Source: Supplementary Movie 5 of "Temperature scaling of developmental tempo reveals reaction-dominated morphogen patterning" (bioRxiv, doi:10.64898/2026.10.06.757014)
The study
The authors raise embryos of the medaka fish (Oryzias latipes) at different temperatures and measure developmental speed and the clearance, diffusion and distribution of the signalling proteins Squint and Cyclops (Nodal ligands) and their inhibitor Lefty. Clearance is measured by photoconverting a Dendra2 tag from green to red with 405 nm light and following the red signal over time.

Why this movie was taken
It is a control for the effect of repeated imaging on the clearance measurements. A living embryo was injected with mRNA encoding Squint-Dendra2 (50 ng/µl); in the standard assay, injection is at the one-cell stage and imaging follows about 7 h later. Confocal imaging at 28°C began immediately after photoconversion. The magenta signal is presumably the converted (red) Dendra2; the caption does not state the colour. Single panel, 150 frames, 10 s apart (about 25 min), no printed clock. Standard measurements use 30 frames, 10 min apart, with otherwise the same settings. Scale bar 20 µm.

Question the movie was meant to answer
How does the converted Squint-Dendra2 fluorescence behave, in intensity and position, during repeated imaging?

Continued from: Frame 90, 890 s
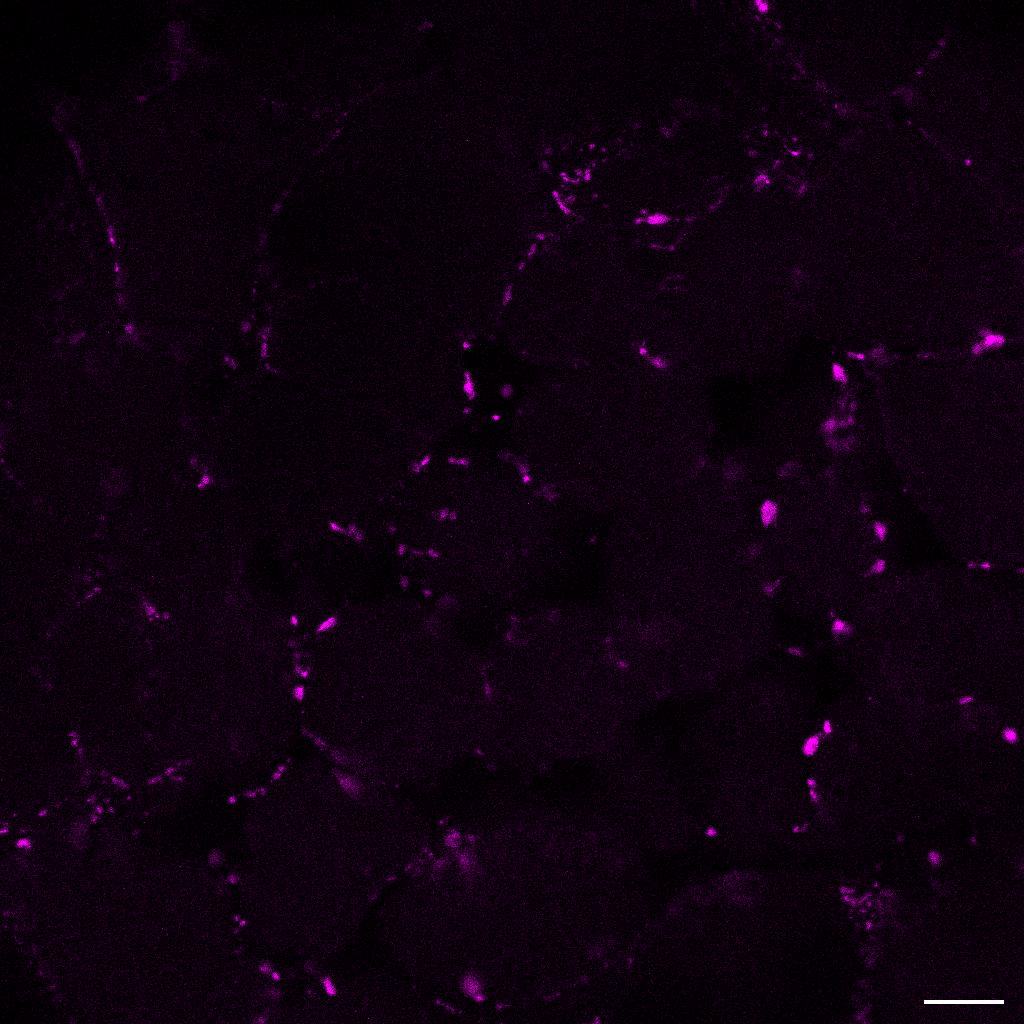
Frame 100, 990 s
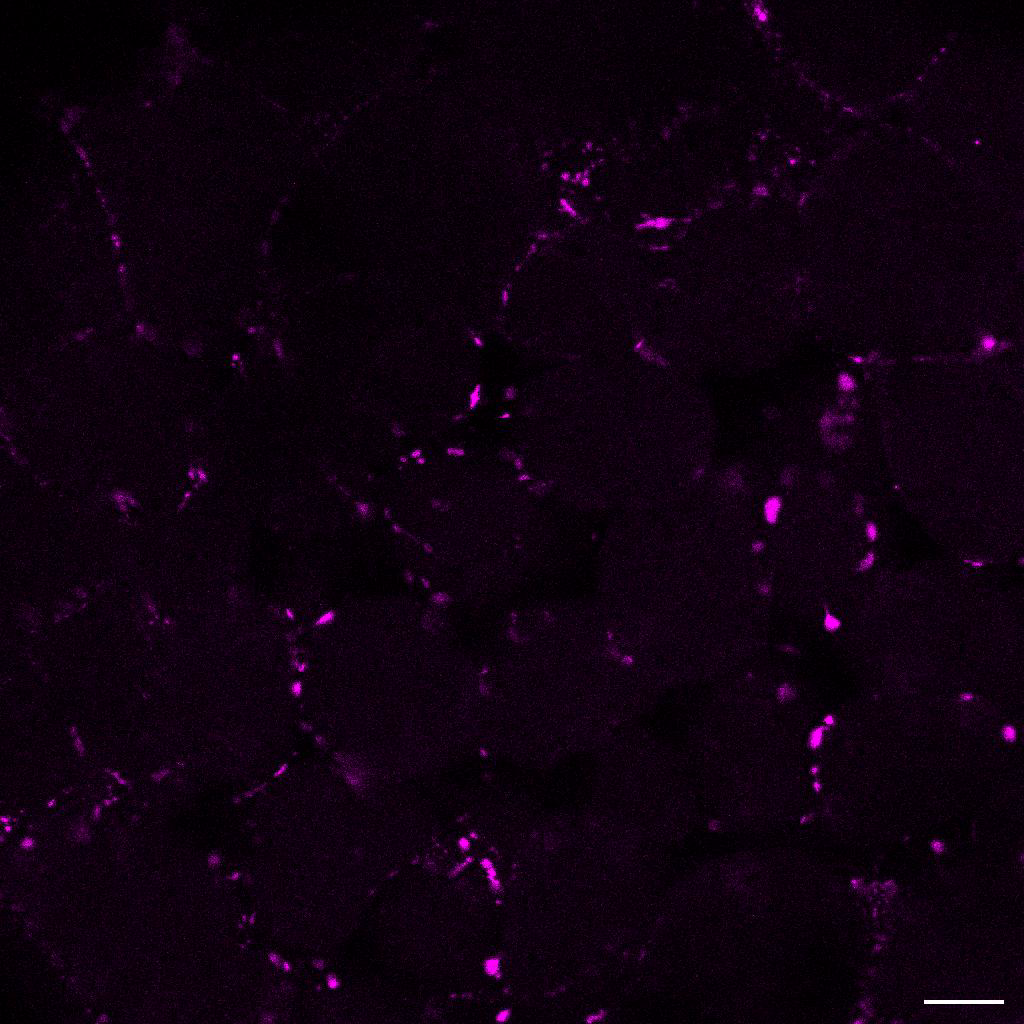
A blastomere divides, and converted Squint marks the cleaving surface. The oval lower-central cell has a ligand deposit on each of two opposite sides. From about 890 s both advance into the cell: the upper one lengthens inward as a streak while the lower one moves about 5 µm toward it, and the distance between them falls from about 27 to 15 µm by 950 s. By 960–990 s a thin dark cleft joins the two, leaving a small rounded cell beside a larger one. Paired inward movement followed by separation of one profile into two is what a cleavage furrow produces, although part of the furrow may have closed above or below the section. The ligand was probably already on the surface and was drawn in with it, since gains within tens of seconds cannot be newly made, converted protein. Medaka blastomeres divide out of step from early stages (PMC3131289), which fits undivided neighbours.

The recently opened space persists without diffuse glow, while the deposit on its upper edge moves about 6–8 µm farther and joins a line of dots along the adjoining border. A soft spot appears beside the lower-right gap by about 940 s.

After 100 exposures, mean signal is about 3% above the start and the bright deposits together about a third brighter.

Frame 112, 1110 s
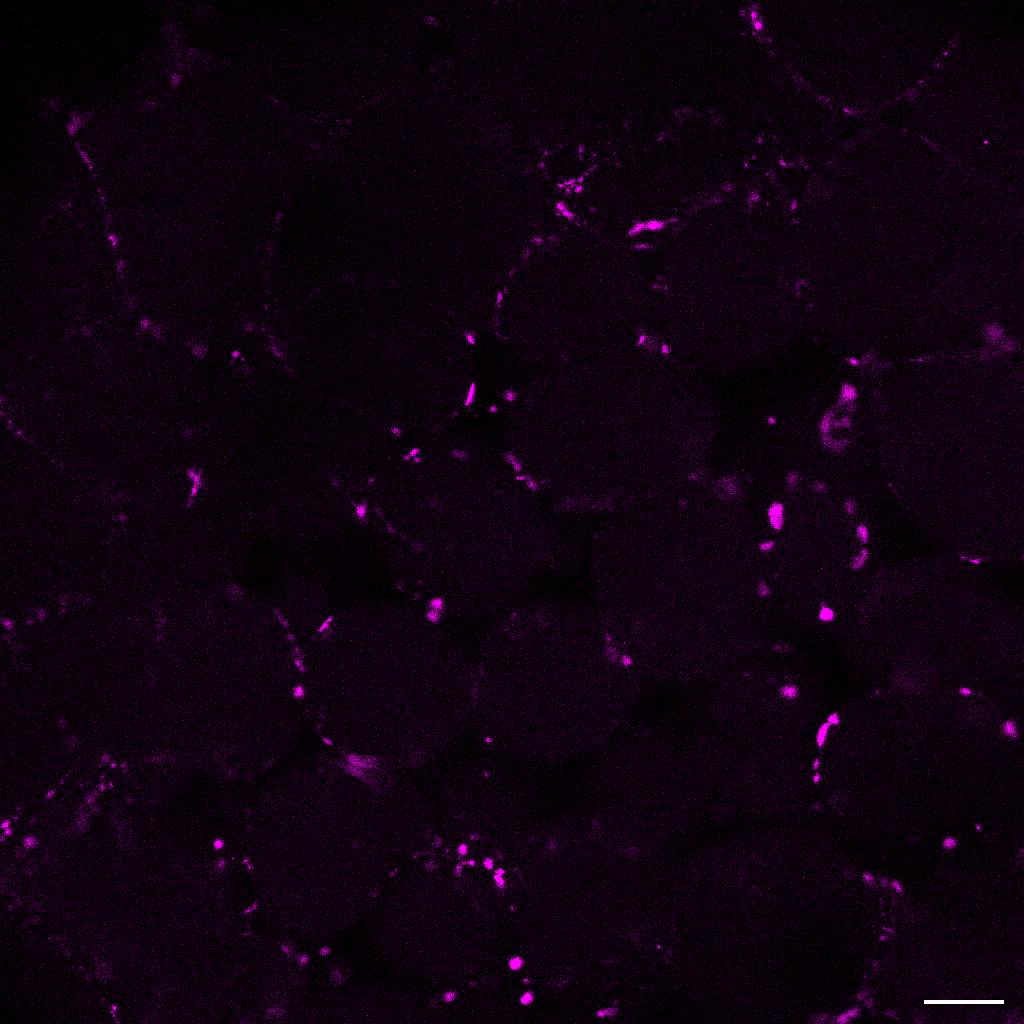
The two daughters of the lower-central division stay apart: a dark cleft a few micrometres wide separates them, crossed by a dot on its line, and the chain of ligand at the upper end breaks into separate dots. Two bright deposits at the lower end move together by about 6–8 µm, probably as the daughters round up and pull their surfaces with them.

Cells around the central gap shift again, narrowing its upper part, and a faint band of converted Squint strengthens there from about 1040 s. A cell contact tilting into the section would explain this, with ligand spread along its face. A hazy fan left of the lower-central cluster also strengthens, probably ligand just outside the focal plane.

Beside the right-hand gap, the dim patch sharpens into a loop with a darker centre. Its outline supports Squint at the rim of a membrane-bound structure, either a large vesicle or a protrusion. Inside that gap, a dot appears by about 1010 s and then moves less than 1 µm in 100 s. This argues for tethering, perhaps to a thin protrusion or matrix, since a freely diffusing particle would wander.

After 112 exposures, 3.7 standard series, mean signal stays about 3% above the start.

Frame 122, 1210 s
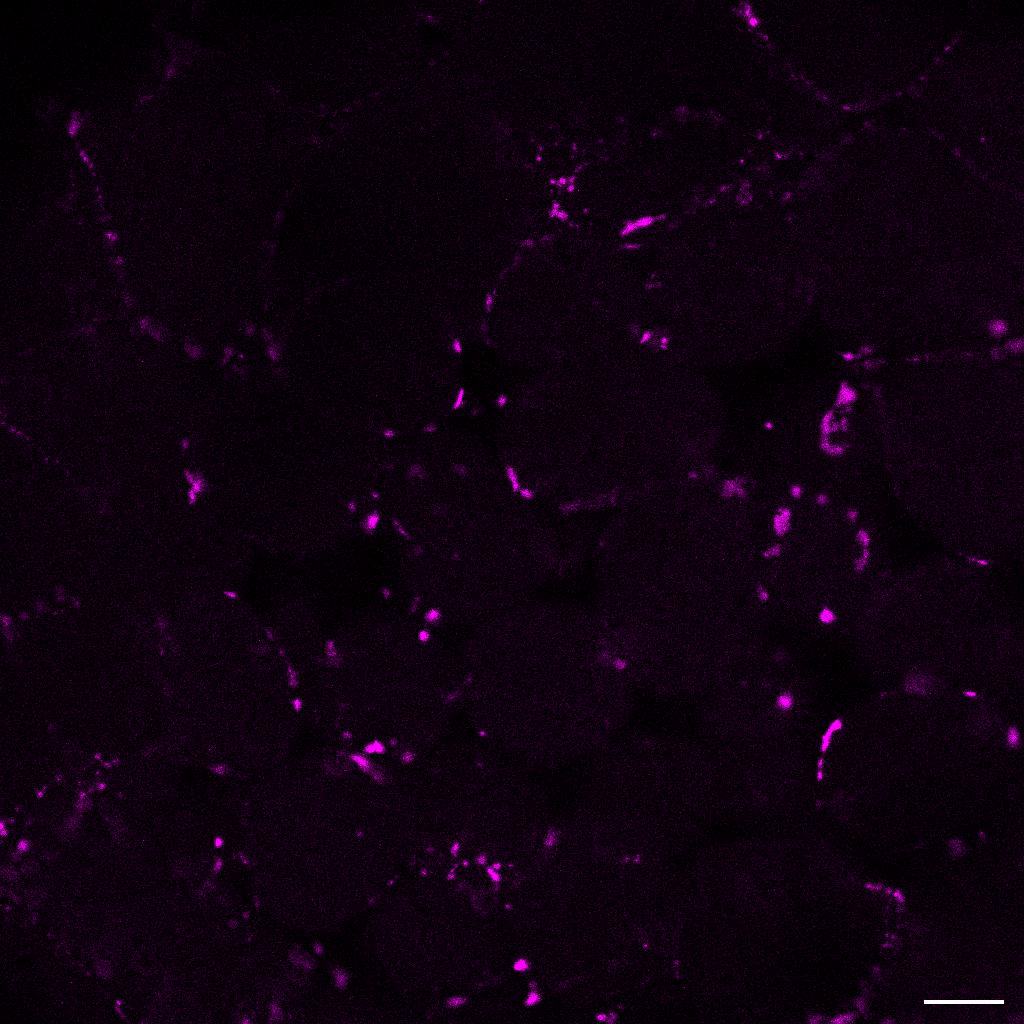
The blastomeres keep rearranging, and cells around the central gap appear to be completing a contact. The gap's upper part closes further while the faint band of converted Squint above it persists and tilts slightly, which supports a cell interface rather than ligand diffusing into the space.

The hazy fan left of the lower-central cluster resolves into bright dots and short streaks by about 1140–1180 s, so compact deposits have probably moved into focus. Nearby, two touching deposits separate from about 3 to 5–6 µm, as if attached to neighbouring borders sliding apart or to one stretching membrane. The deposit on the opened space's upper edge moves about 7 µm and blurs. The large cell on the right of the central gap is still one smooth profile, but haze spreads into it from the deposit at its lower-left corner from about 1150 s, perhaps ligand-bearing membrane just outside the section.

The loop beside the right-hand gap keeps its bright rim and dark centre, while the dot inside that gap moves only about 1 µm, strengthening the case for tethering.

After 122 exposures, about four standard series, mean signal is still about 3% above the start, so no net loss is detectable.

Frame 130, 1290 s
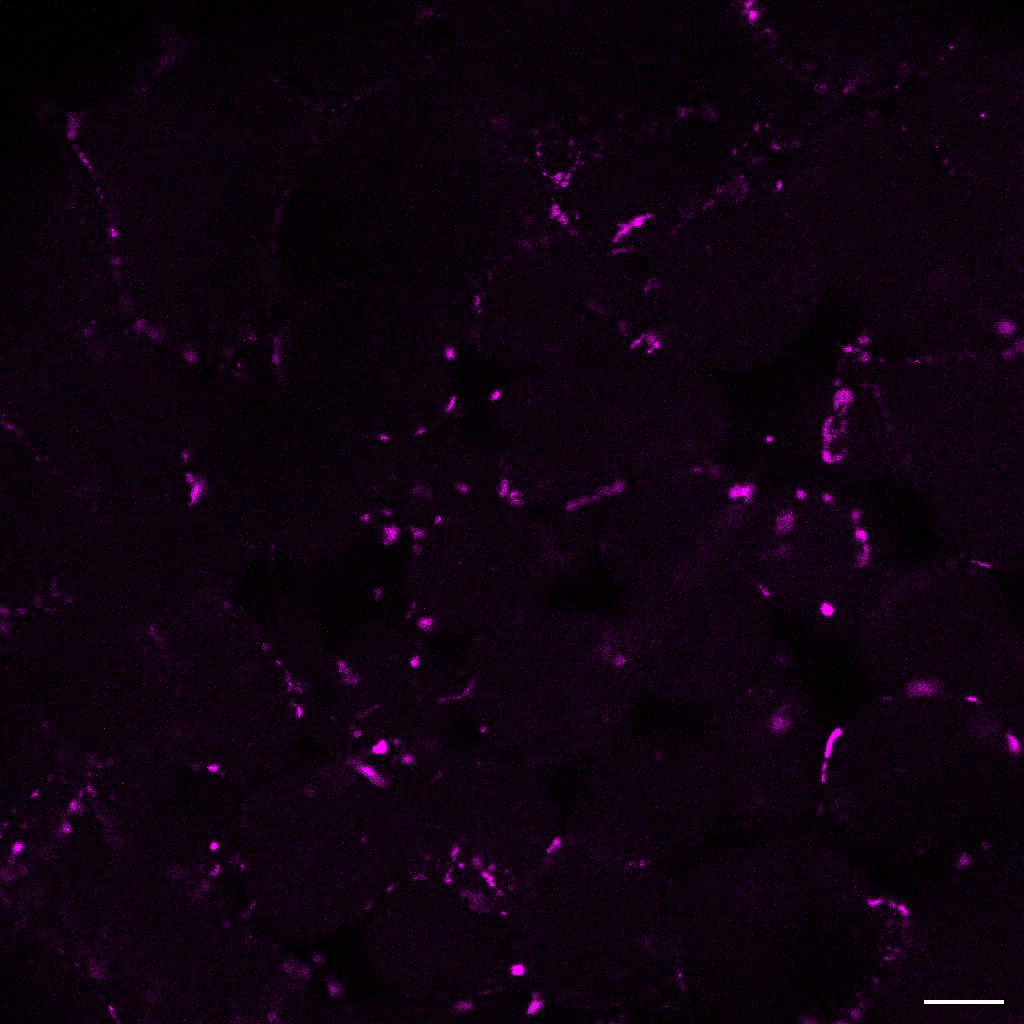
A second blastomere, the large one on the right of the central gap, probably begins to cleave. Until about 1230 s it is one profile; by 1260–1290 s a diffuse band of converted Squint runs diagonally across it, joining the deposits at two opposite corners. Haze spanning the cell before any sharp line appears suggests a ligand-bearing furrow approaching from above or below the section. The upper-right cell may also be starting: its outer border bends inward and breaks into dots from about 1250 s.

The older band above the central gap sharpens into a tilted line about 14 µm long, as expected if a ligand-bearing contact rotates edge-on into the section. Just left of it, the two deposits that had begun separating move from about 6 to 10 µm apart while a small dark space appears beside them. They are probably carried by a stretching or parting membrane, and no diffuse ligand is visible in the space.

The dot inside the right-hand gap moves about 3–4 µm, more than before, but in the same direction as the nearby loop's lower end. Tethering to moving cells or matrix remains plausible, although this is weaker evidence than its earlier stillness.

After 130 exposures, 4.3 standard series, mean signal is still slightly above the start.

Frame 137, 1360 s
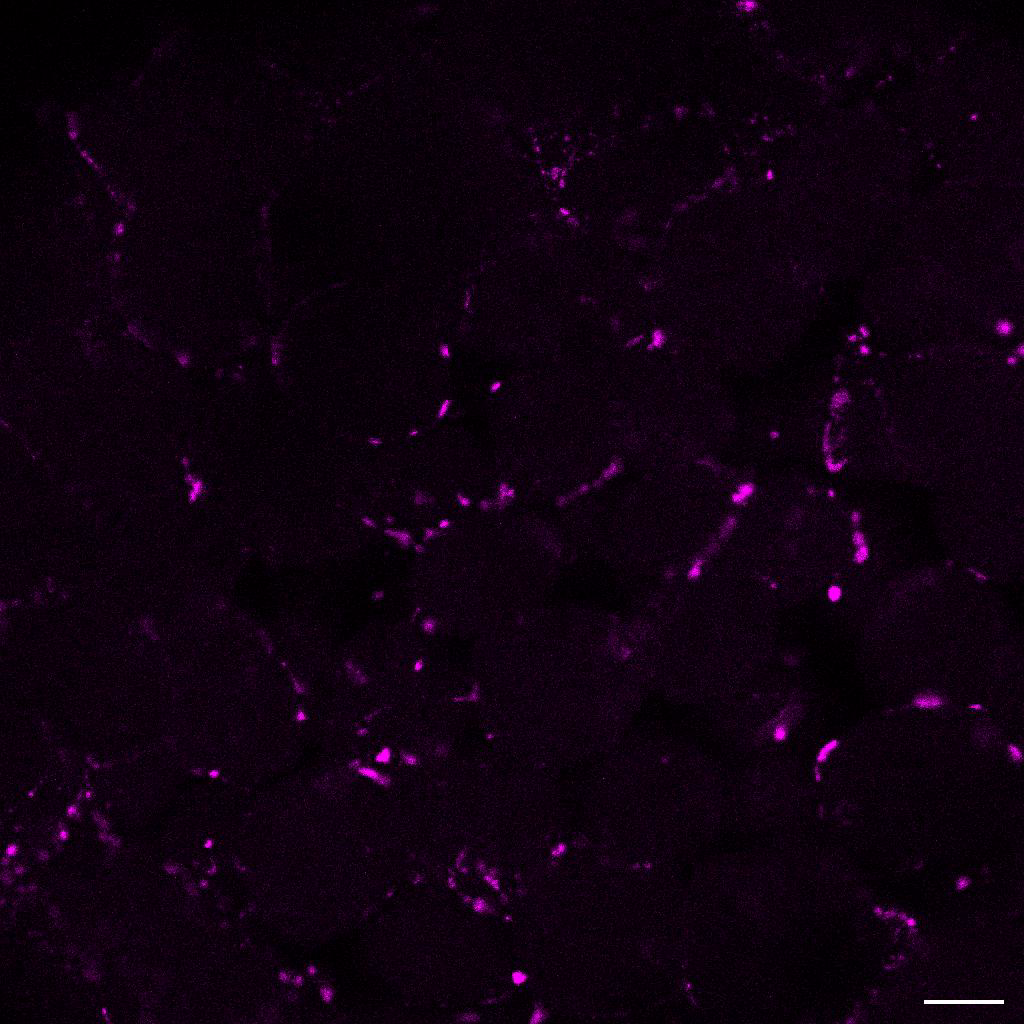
The blastomere to the right of the central gap now divides, and converted Squint lines the new interface. The diagonal haze across it narrows from 1300 s into a beaded line, about 25 µm of it sharp by 1340–1360 s with the rest still hazy, and the single profile becomes two rounded cells on either side. A contact that splits one cell and spans its whole width is a division membrane, rather than ligand spreading outward from the junction.

Two more cells cleave. In the upper-left cell, the ligand-dotted outer border folds inward from about 1310 s into a sharp notch 3–4 µm deep, so the furrow is seen in profile. In the upper-right cell, a dark cleft grows from the right-hand gap toward the bent outer border from about 1310–1350 s. Ligand on these surfaces moves with them.

The bright streak on the upper-central border fades to haze, while the soft spot by the lower-right gap sharpens, again fitting focus changes. The dot inside the right-hand gap and the loop's lower end shift about 2 µm in roughly opposite directions, so a direct tether between them looks less likely.

After 137 exposures, about 4.6 standard series, mean signal is still not below the start.

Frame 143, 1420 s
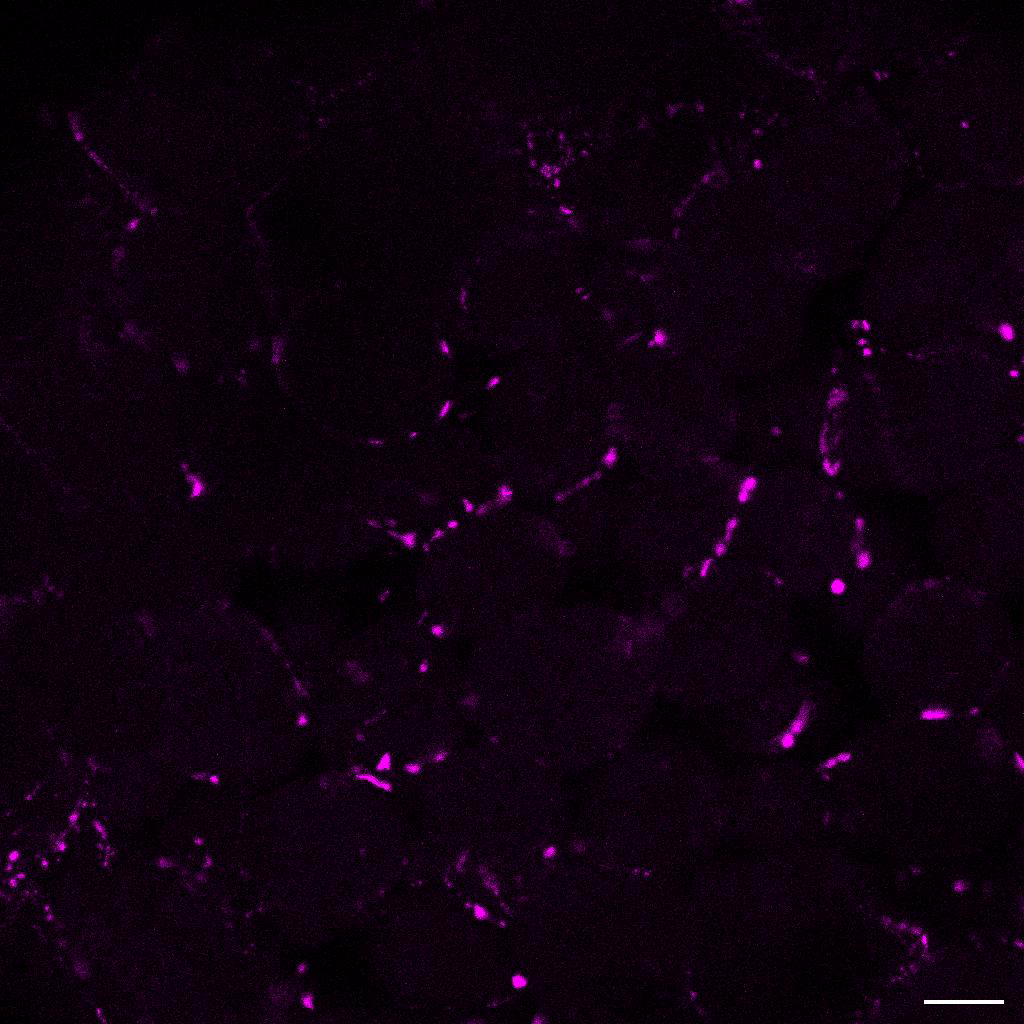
The dividing blastomeres carry on, and the new interface right of the central gap shows that converted Squint sits in discrete clusters. The line resolves by 1390–1400 s into four or five beads over about 25 µm, which hold their spacing to 1420 s, while the hazy lower half brightens and sharpens between the two daughters. The beads are probably surface ligand drawn in with the furrow, held by receptors or matrix in the cleft, or carried in vesicles delivered there; local gathering is possible.

In the upper-left cell, the furrow deepens from the outer side and the opposite border bends in by about 1390 s, narrowing the cell's waist from about 38 µm before cleavage to 25 µm at 1410 s. In the upper-right cell, the dark cleft reaches the outer border by about 1390 s, so two halves are now separate.

Next to the lower-right gap, the haze above the bright spot sharpens into a streak about 11 µm long, probably a cell face turning edge-on. Faint, dotted rims become clearer around the rounded cell there and the large upper-left cell, so some ligand lines cell surfaces more thinly. The dot inside the right-hand gap moves about 1 µm.

After 143 exposures, about 4.8 standard series, mean signal remains slightly above the start.

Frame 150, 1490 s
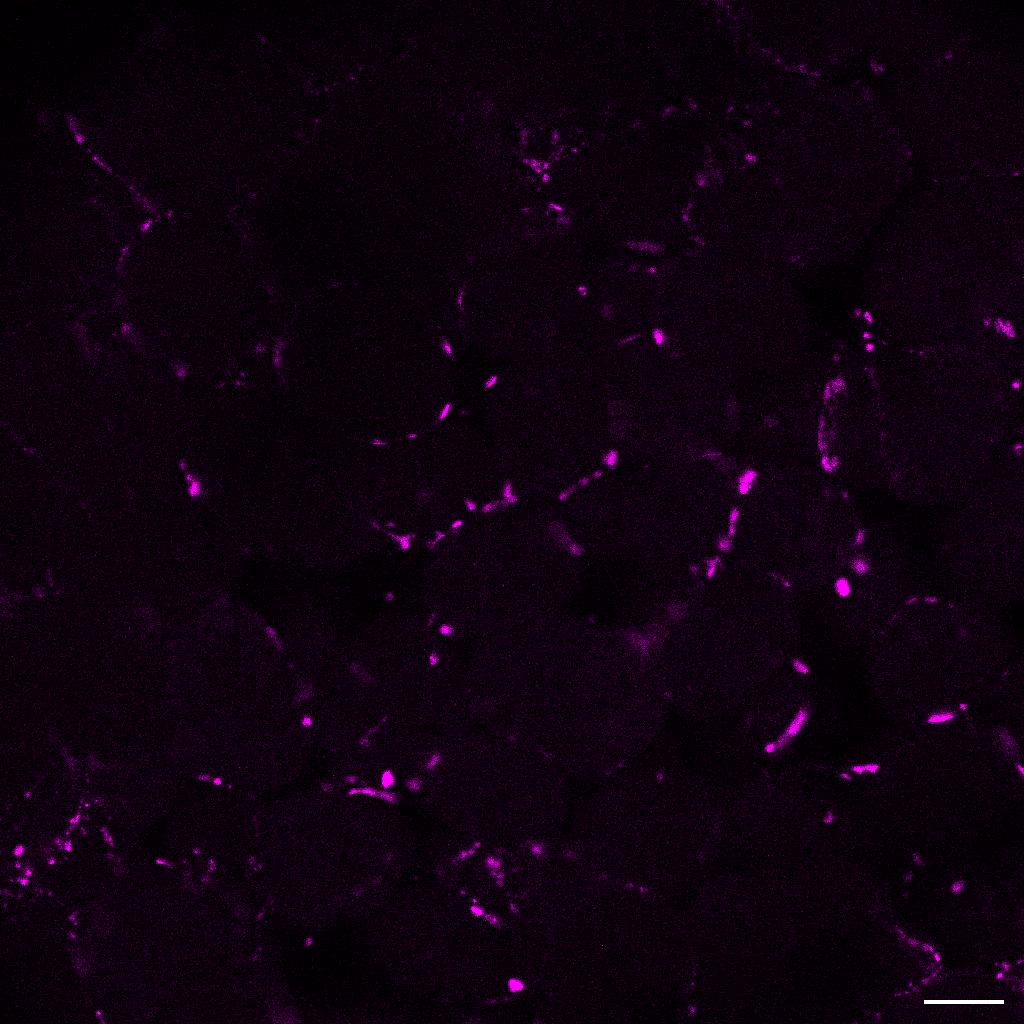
The upper-left blastomere nearly completes its cleavage in the last 70 s. Its opposed notches close from about 25 to 10 µm, a few dots of converted Squint lead the advancing tip, and a fine line bridges the rest, so ligand on the outer surface is carried into the new contact. At the division right of the central gap, the beaded interface keeps its pattern. The rounded cell above the central band shows a hazy stripe with a deposit at each side, which could be another division just outside the section.

The streak beside the lower-right gap becomes an evenly bright curve about 14 µm long as its bright end spot shrinks, which supports a cell face turning edge-on. The neighbouring rounded cell's profile shrinks as its dotted upper rim moves inward by about 4 µm, probably because the section cuts nearer its pole.

After 150 exposures, five standard series, mean signal is about 2% above the start and the bright deposits together about 50% brighter, while the haze over cells is about 3% fainter. Severe bleaching is therefore unlikely. One zebrafish model uses a Squint clearance rate of 0.0001 per second (PMC4887204), which predicts about 14% loss in 25 minutes; membranes entering focus, or further conversion, could hide a loss of that size.

